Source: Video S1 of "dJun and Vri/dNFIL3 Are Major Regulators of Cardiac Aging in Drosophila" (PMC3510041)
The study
The authors compare gene expression in hearts of younger and older adult flies, then film hearts in intact, anaesthetised adults of various ages, with or without heart-specific genetic changes or drug treatment, to measure heart performance.

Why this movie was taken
It is the 10-day-old example in a series of control flies of different ages. The fly is a male, w/Y; UAS-mitoGFP/+; Hand-GS/+. RU486 in the food switches on the heart-specific driver, so GFP targeted to mitochondria labels the cardiac tube. The fly is held by its wings and filmed through the cuticle with a fluorescence stereomicroscope. Single greyscale panel, bright = GFP; no labels. The methods give 1000 frames per movie at 32 frames/s; the caption gives a movie speed of 10 frames/s. The file has 1000 frames but only about 500 distinct ones, so real time per frame is unsure. No scale bar; 80 by 50 pixels.

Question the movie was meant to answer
How does the labelled heart move over time in a control fly of this age, in rate, regularity and width?

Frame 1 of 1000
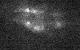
The adult fly heart is a muscular tube under the dorsal abdominal cuticle, widest at its anterior conical chamber. Its thin wall is made of paired cardiomyocytes packed with mitochondria, because constant beating needs a steady ATP supply. In other work, pacemaker activity arises within the heart itself, calcium entry triggers myofibril shortening, and the tube narrows to drive haemolymph, then refills through valved ostia as it relaxes. Here RU486 has activated Hand-GS, so mitoGFP marks where cardiac mitochondria lie; it reports wall position, not calcium or voltage. The movie asks how often, how evenly and how far the walls move in a 10-day-old control, a baseline for age-related decline.

In this frame the heart shows two GFP-rich side walls flanking a dimmer interior, probably the haemolymph-filled lumen seen through the thinner dorsal wall. The walls stand well apart and diverge along the tube, which suggests an open chamber, probably the conical chamber, but a single frame cannot place it in diastole or systole. The brightest spots are probably mitochondria-dense cardiomyocyte regions, although Hand-driven pericardial cells could contribute. A fainter patch beyond the gap may be the next stretch of heart, dimmed by pigmented cuticle or depth.

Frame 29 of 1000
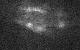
The heart is beating fast: its cardiomyocytes shorten and relax together at least five times in this interval, roughly one beat every five to six file frames. That is about 2 beats per second at 10 frames/s or 6 at 32. In other work normal flies beat 4–6 times per second (PMC6447591), so the faster reading fits better. At each beat the mitoGFP-rich walls close by about a quarter to a third and the space between them partly fills with signal, probably because mitochondria-packed wall cells crowd inward as the lumen narrows. The walls now stand far apart around a dim, broad lumen, matching the widest opening earlier in this interval, so the first frame was probably only partly relaxed.

Relaxation in fly hearts generally follows calcium re-uptake into the sarcoplasmic reticulum, with elastic recoil and attached alary muscles pulling the wall outward so haemolymph can enter; none of these steps is reported here. The bright wall regions and the patch beyond also shift slightly along the body axis, suggesting that the heart moves lengthwise as it beats, although body motion could contribute. Regularity cannot yet be judged.

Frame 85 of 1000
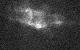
The cardiomyocytes contract about eleven times in this interval and the heart is now near systole, but one long diastole breaks the rhythm early on. After an incomplete closure the chamber widened through several successive views without contracting, until its walls stood about a third farther apart than at the start, and then it closed sharply. Ten file frames separate the contractions on either side, about two usual beats (1 s at 10 frames/s, 0.3 s at 32). The steady widening argues against a hidden beat. Probably the pacemaker fired late or a beat was dropped while filling continued, so diastolic width depends partly on filling time. The next openings were also wide, and the heart then returned to closing about every four file frames.

Mitochondrial signal now spans the chamber as a band between the walls. This is probably wall muscle crowded together as circular myofibrils shorten, though a valve or ostial region is possible. The brightening is better explained by crowding or refocusing than by new GFP. The fainter patch beyond also narrows and brightens, supporting its identity as the next heart stretch contracting at nearly the same phase, probably through electrical coupling between cardiomyocytes.

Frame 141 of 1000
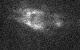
The heart contracts at least eight times in this interval and is now strongly narrowed, close to systole. For part of it the chamber seems to hover at a middling width, but its form alternates from view to view. In one form a mitochondrial strand crosses between the walls; in the other the strand is gone and two compact mitochondria-rich spots on facing walls are drawn inward. So the apparent plateau is a heart beating about every four file frames and caught on opposite sides of its beat, not a sustained partial contraction. Full closures and wide openings then return, the widest near the end.

The constriction is uneven. The facing spots, where the tube is narrower, approach each other proportionally more than the broader walls do. Stronger circular shortening there is one explanation; a valve or ostial cell pair is another. Signal now rings a small dim lumen, as expected if wall muscle crowds around the remaining haemolymph.

The next stretch's bright wall spot moves outward and inward roughly in step, again supporting coupled contraction. Open states still differ in width, which is expected if filling time varies from beat to beat.

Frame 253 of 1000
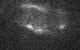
The heart has stopped in diastole after more than twenty quick beats. Until now the cardiomyocytes closed and reopened the chamber about every four to five file frames, usually by a quarter to a third. Shortly before the stop, three successive views show the chamber held partly narrowed with compact facing spots, either a hesitant relaxation or beats caught at the same phase. After the last systole the chamber has widened through four successive views to nearly twice its closed wall spacing. Six file frames without a contraction already exceeds its usual beat, so this is a true long diastole: probably a late or missing pacemaker impulse while filling continues.

The pause shows the order of refilling. The two mitochondria-rich spots first stand close together around a small dim lumen, then separate as the chamber opens, and the strand stays absent. Compact inward spots therefore belong to early refilling, whether they are circular muscle, ostial cells or valve cells. One wall now forms a thin, smooth line, as expected when wall muscle stretches around a filled lumen.

The next stretch's spot moves outward too, and away from the chamber, which favours the heart lengthening as it relaxes over whole-body motion. The opposite wall moves farther, perhaps reflecting uneven attachment or a tilted view.

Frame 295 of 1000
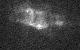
The heart ends its long diastole with one sharp contraction and then beats again; it is now close to systole. The chamber first stayed open for three more views, filling slightly further. The cardiomyocytes then closed it to about half that spacing, fourteen file frames after the previous systole, about three usual beats (1.4 s at 10 frames/s, 0.4 s at 32). The closed width was like that of ordinary systoles, so the larger stroke came from extra filling rather than a tighter squeeze. The next two openings were still wide, then at least five more contractions followed over a more usual range. That recovery argues for a missed or delayed beat, not failing muscle.

In the present view the mitochondrial strand resolves as a nearly continuous, curved line running from wall to wall beside a thin dark strip, across a chamber that still has a lumen. It probably marks circular muscle in the near wall, thickened by shortening, or an ostial or valve cell; the dark strip could be a cell border or fold.

The next stretch's bright spot has moved inward and toward the chamber, reversing its diastolic shift. This supports lengthwise shortening during contraction, perhaps driven by the longitudinal muscle fibres that form along the heart's ventral surface at metamorphosis (PMC5044875).

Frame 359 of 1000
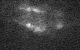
The heart contracts about a dozen times in this interval and is now in ordinary diastole, so the cardiomyocytes keep relaxing fully between beats. The chamber opens to a similar width in most beats, clearly less than in the long diastole before, and its closed spacing is about a quarter to a third smaller. No pause of that kind occurs here. In the middle of the interval the width seems to waver only slightly, but strand and compact-spot views alternate, so the heart is beating about every four file frames and is simply caught partway through closing and opening.

The cross-chamber strand is strongest as the chamber closes, while the facing spots are compact and drawn inward when it is reopening. Circular muscle thickening as it shortens and thinning as it stretches would explain the strand, though an intermittently closing valve would too.

The next stretch's bright spot moves outward with this opening, consistent with coupled relaxation. It also tends to move away from the chamber on opening and back on closing, which supports modest lengthwise shortening with each beat.

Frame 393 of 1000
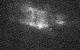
The heart leaves diastole and contracts about seven times; it is now narrowed again. Midway the chamber alternates in successive views between two forms of nearly equal width. In one, a faint strand crosses between well-separated wall ends and the next stretch is drawn in; in the other, compact spots sit close together around a small lumen and the next stretch lies farther out. These are probably closing and reopening phases of a beat about four file frames long, so the near-constant width does not mean weak contraction.

The current view separates two movements. The wall ends at the strand are still nearly as far apart as in diastole, while the broader part is about a third narrower. These regions may therefore contract slightly out of phase, or the spots may be ostial or valve cells moving within the wall outline.

The next stretch's spot moves inward with closure. Over the interval the chamber and this spot also slide together along the body axis, so a slow displacement of the whole heart, probably from body movement, is added to the beat-linked shortening.

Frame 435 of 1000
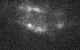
The heart contracts seven to nine times and ends in wide diastole, so each contraction still reverses fully. For most of the interval closures and openings alternate about every four to six file frames. In between, four successive views are all narrowed with a thick mitochondrial strand. This could be one prolonged systole, or beats whose reopenings fell between the views. Normal alternation follows at once, so it was not a lasting failure to relax.

The reopening is not uniform. Early in the interval the broader chamber was partly open while the facing mitochondria-rich spots were compact and still drawn inward, inside the wall outline. The next stretch's spot moves outward with the broader chamber. The spots could be ostial or valve cells, possibly lips pushed inward as haemolymph enters, or part of a muscle ring that relaxes late, so spot spacing alone is a poor measure of systole.

The cross-chamber strand returns as the chamber narrows and is now gone. It could be shortened circular muscle, or the same cells changing shape: in larval hearts, valve cells are round in diastole and elongate in systole (PMC11925464).

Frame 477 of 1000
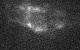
The heart completes nine or ten contractions, each followed by relaxation, and is again in wide diastole. This is its steadiest stretch so far: closed and open views alternate about every four file frames, roughly 2.4 beats per second at 10 frames/s or 7 to 8 at 32. At each systole the broader chamber narrows by about a quarter to a third, the cross-chamber mitochondrial strand brightens, and the next stretch's spot moves inward. The closed and open widths barely change from beat to beat, so the cardiomyocytes shorten to a repeatable extent at a steady pace.

The open chamber carries compact, separated spots and little strand, while closure blurs the spots and fills the chamber with a mesh of signal, as expected if wall muscle crowds over the lumen.

In the current open view a faint strand still joins the two compact spots. That coexistence weakens my idea that spots and strand are alternative shapes of the same cells. They may instead be the sides and near face of one ring, either circular muscle or an ostial cell pair, whose near face thins as it stretches.

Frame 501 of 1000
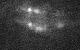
The heart contracts about five times in this short interval and is now close to full diastole. Each closure narrows the broader chamber by up to about a third, and it is nearly fully open again within two to four file frames, so relaxation keeps pace with a fast beat. The spacing of closures varies between four and six file frames, slightly less even than just before, partly because each beat is caught at only two or three moments.

One closure is shallower and shows compact spots drawn inward rather than a strand, so it was probably caught while already reopening. The other closures show a mitochondrial strand slanting across the chamber, blurred spots and mesh-like signal between the walls. The strand therefore belongs mainly to contraction and the compact spots to refilling, as expected if circular muscle thickens while shortening. Ostial or valve cells at the same site remain possible, and focus changes could contribute.

The next stretch's spot moves inward with every closure and back out, again fitting coupled contraction.

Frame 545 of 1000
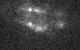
The heart makes about nine contractions in this interval and ends in ordinary diastole. Closures come mostly every four to five file frames and narrow the broader chamber by about a quarter to a third, so the cardiomyocytes' extent of shortening still looks repeatable. One refilling, near the middle, is slower than the rest: the chamber eases open through several successive views before closing sharply. It reaches only the usual width, so this was a slightly delayed beat rather than a long pause.

The mitochondrial strand is brightest in closed views, arching across the chamber where the wall ends are not yet close together. In some other views the spots have drawn inward around a small dim lumen and the strand is weaker, although the broader part is already widening. This recurrence supports circular muscle or ostial cells moving later than the broader wall, perhaps ostial lips pushed inward during filling.

The next stretch's spot moves inward with each systole and returns, fitting coupled contraction.

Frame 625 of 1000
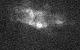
The heart contracts thirteen to fifteen times in this interval and ends in strong systole. Early on its diastoles grow unusually wide, with the walls up to about a fifth farther apart than at the start. Contractions still fall between these wide openings, so this is fuller filling rather than a pause. Diastolic width then returns to normal. In the current systole the walls stand at about half their widest spacing here; part of this large range comes from the wide diastoles, since closed width varies less.

Later the chamber seems to narrow stepwise, but strand and compact-spot views alternate throughout. The drift therefore comes from successive beats caught at slowly shifting phases, not from one slow contraction, and implies a fairly even rhythm of four to six file frames per beat.

The mitochondrial strand is thin when it crosses a wide chamber and thick in the current systole, as expected if circular muscle begins to shorten before the broader wall moves and thickens as it does so. The next stretch's spot is still well outward in several of these thin-strand views and has moved inward by systole, so contraction of the two regions is closely but not perfectly timed.

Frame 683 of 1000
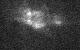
The heart contracts about eleven times between the previous systole and the present one. The first few beats are even, each running from a strand-crossed systole, through compact spots in a half-open chamber, to full diastole, and taking five to six file frames. This order can be followed directly here and agrees with the strand marking contraction and the spots refilling. One refilling is slower, the spots separating gently over three views, and very tight closures follow it before wide openings return.

Chamber width alone does not define the state of the beat. The previous systole had a thick strand spanning well-separated wall ends; now the chamber is about as narrow, but the strand is nearly gone and two compact spots stand less than half their open distance apart. Probably the earlier view caught closing and the present one the turn toward reopening, with the marked ring muscle or ostial cells lagging behind the wall.

The next stretch's spot moves outward on opening and inward on narrowing, again fitting coupled contraction.

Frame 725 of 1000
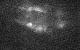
The heart contracts at least five times and ends in wide diastole. Clear closures are eight to ten file frames apart in much of this interval, longer than the usual four to six. The beat may have slowed, or further beats may lie between the views, because the chamber often appears at middling width. It opens almost fully more than once on the way and finally widens to about one and a half times its closed spacing, so the cardiomyocytes still relax completely.

Closed views carry a thick mitochondrial strand and a grainy mesh between the walls, while partly open views show compact spots drawn inward and little strand. The compact form leads into opening and the spots then separate, as in earlier refillings. This supports the marked ring muscle or ostial cells moving out of phase with the broader wall.

At full opening, the next stretch's spot moves outward and a faint patch lies opposite it, probably that stretch's other wall. Both stretches therefore appear relaxed together, as expected of coupled cardiomyocytes.

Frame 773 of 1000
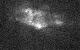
The heart contracts about ten times in this interval and is now in systole. The first beats have shallow reopenings for several successive views; then full openings return, reaching the widest point of this interval, and closures follow about every four to five file frames. The broader chamber narrows by about a third in the fullest beats, so the cardiomyocytes still shorten and recover well.

Closed phases carry a thick mitochondrial strand, and open phases show compact, separated wall spots with little strand. In the current systole a grainy mesh spreads between the walls and the spots are close together. This fits the strand marking closing, probably as circular muscle thickens and crowds together over the lumen.

The next stretch's bright spot and the faint patch opposite it have closed to about half their diastolic spacing, which supports the patch being its other wall. The spot also sits slightly nearer the chamber in systole, supporting lengthwise shortening.

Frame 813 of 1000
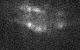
The heart completes about eight contractions and ends fully open. Closures come steadily every four to six file frames, and in each the broader chamber narrows by about a quarter to a third before reopening, so shortening and relaxation remain repeatable. From the systole that opened the interval to the present diastole its walls have moved to about one and a half times their closed spacing. The next stretch's two walls separate to nearly twice theirs, again fitting coupled relaxation.

The strand returns with most closures and is absent or faint at full opening, when the compact spots stand far apart. In one view it crosses a chamber that is still wide. Circular muscle starting to shorten before the broader wall moves could explain this, although a focus change remains possible. So a strand does not by itself mean that the chamber is narrow, even though it mainly accompanies contraction.

The evenness of the beat here, without any long diastole, suggests that the pacemaker is firing regularly.

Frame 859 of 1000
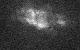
The heart pauses once in diastole during this interval and then resumes; after eight or nine contractions in all it is again in systole. Following an ordinary closure the chamber opened and kept widening through four successive views, with compact spots moving steadily apart, until its walls stood about 30% farther apart than in the diastole that opened the interval. It then closed sharply with a mitochondrial strand across it. The two systoles are ten file frames apart, about two usual beats (1 s at 10 frames/s, 0.3 s at 32). As in the two earlier pauses, a late or missed pacemaker impulse with continued filling is the likely cause, and beating returned at once.

The pause again gives a clear order: compact spots as refilling begins, spots apart at full opening, and the strand on contraction. In the current systole the spots have spread along the wall, a thick strand curves across the chamber, and mesh-like signal fills it, as expected if shortened circular muscle crowds over the lumen.

The next stretch's walls opened wide during the pause and closed with the chamber, so both regions share the same missed or delayed beat.

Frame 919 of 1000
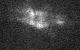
The heart contracts eleven or twelve times and ends in strong systole, its broader chamber about a third narrower than in the preceding diastole. The cardiomyocytes therefore still shorten and recover fully. Intervals vary from about four to eight file frames, with a run of shallow or partly caught beats in the first half before more even, deeper ones.

Views with similar chamber width differ in other ways. In some, the mitochondria-rich spots are compact and drawn inward and the strand is absent; in others, the strand spans more separated wall ends. This again fits compact spots as a sign of refilling and the strand as a sign of closing.

The next stretch does not keep one order with the chamber. In several views a thin strand already crosses the wide chamber while the next stretch is still open; in others the next stretch has moved inward for much the same chamber width. The small timing difference could reflect a conducted wave, but its direction is unclear.

In the current systole, crowded wall signal rings a small dim lumen; the drawn-in spots and lingering strand probably place it near the turn toward relaxation.

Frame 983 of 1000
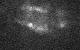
The heart contracts eleven to thirteen times and is now in wide diastole, so the cardiomyocytes still open the chamber fully. Early in the interval the chamber seems to stay at middling width, but strand and compact-spot views alternate one after another. The heart is therefore beating about every four file frames and is caught halfway through closing and reopening. Deep closures and full openings then alternate, and the chamber has finally opened to about one and a half times its closed width.

The mitochondrial strand is brightest in closing and closed views, as expected if near-wall circular muscle thickens while shortening. After the tightest closures it vanishes and the compact spots sit close together around a small dim lumen, then separate as the chamber refills. This suggests that compact spots begin in late systole and persist into refilling.

The next stretch opens and closes with the chamber. In the early strand views it was often still well open, so it does not lead the chamber in those beats. No long diastole appears in this interval.

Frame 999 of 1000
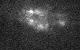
The heart contracts three or four times, and the movie ends near the turn from systole to refilling. The broader chamber narrows by about a quarter to a third each time and reopens almost fully after the first two, so the cardiomyocytes shorten to a fairly repeatable extent.

Wide openings are four and six file frames apart, averaging about 2 beats/s at 10 frames/s or 6 at 32. The last two narrowed views before the end differ: the first has spots close together around a small lumen, the second a strand between more separated wall ends. They may be the end of one systole and the start of the next, with a reopening unseen between them.

In the last contraction the mitochondrial strand precedes the compact spots. The spots then draw in around a small dim lumen while the broader chamber and the next stretch both begin to widen. This again favours ring muscle or ostial cells lagging behind the broader wall. The next stretch moves outward together with the chamber here, so this beat gives no sign that it leads.

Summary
The fly heart is a cardiomyocyte tube that shortens to expel haemolymph and relaxes to refill. MitoGFP marks its mitochondria-rich wall, so the movie reports wall movement, not calcium, voltage or flow. The heart beats throughout, at least 180 to 195 times, from partly relaxed (frame 1) to near the turn into refilling (frame 999). Three long diastoles interrupt the beat, around frames 39–45, 249–259 and 827–833. In each, the chamber keeps widening without contracting, then closes sharply, and beating resumes at once. Probably a pacemaker impulse came late or was missed. There is no lasting arrest or progressive failure to relax.

A mitochondrial strand crosses the chamber as it contracts, while facing compact spots stay drawn inward into early refilling; the pauses and the beats after 625 show this order directly. Strand and spots probably mark circular muscle or ostial or valve cells moving out of phase with the broader wall. The next heart stretch moves nearly in step. Apparent plateaus and stepwise narrowing (before 111, 387, 625 and 935) are mostly successive beats caught at shifting phases. The whole file spans about 100 s at 10 frames/s or 31 s at 32.

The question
Largely, in relative terms. Rate: most beats last four to six file frames, about 2 per second at 10 frames/s or 6 to 7 at 32. Other work gives 4–6 per second for normal flies (PMC6447591), closer to the second reading. Regularity: mostly even, steadiest between 435 and 477. The exceptions are the three pauses, in which successive systoles lie ten, fourteen and ten file frames apart (about two to three usual beats), and some less certain long intervals (for example 695–721). Width: the walls usually close by about a quarter to a third, and the typical open and closed widths do not change from start to end. In the longest pause the walls reach about 40% more than their usual open spacing.

With only two or three distinct images per beat, brief extremes and some beats are missed, and absolute width needs a scale bar. One fly says nothing about ageing by itself. In the 45- and 60-day-old control movies the same measure gives longer typical intervals (about eight file frames) and many more long ones, if all the movies share one timing.

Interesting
1. During a pause the chamber overfills, and the next contraction brings it back to its ordinary closed width (257 to 261), so the stroke is larger without a tighter squeeze. I am confident of the pauses and overfilling, less so of the cause. Calcium imaging at higher speed would show whether the pacemaker impulse is missing or fails to spread.

2. The strand and compact spots follow a different time course from the broader wall (247–261, 625–637, 999). They could be a circular muscle band or ostial or valve cells that move late or are pushed inward by filling. I am fairly sure of the phase difference, but unsure of identity. Faster confocal imaging with valve- or ostia-specific and muscle markers would test this.

3. The heart shortens along its axis with each beat: the next stretch's spot and the chamber's bright spots draw toward each other in systole. Ventral longitudinal muscle, present in adult hearts (PMC5044875), could drive this. Confidence is moderate, because the chamber's bright regions also change form. A slow slide of the whole heart is superimposed; tracking wall landmarks against fixed cuticle marks would separate the two. No consistent lead of either region over the other is seen.

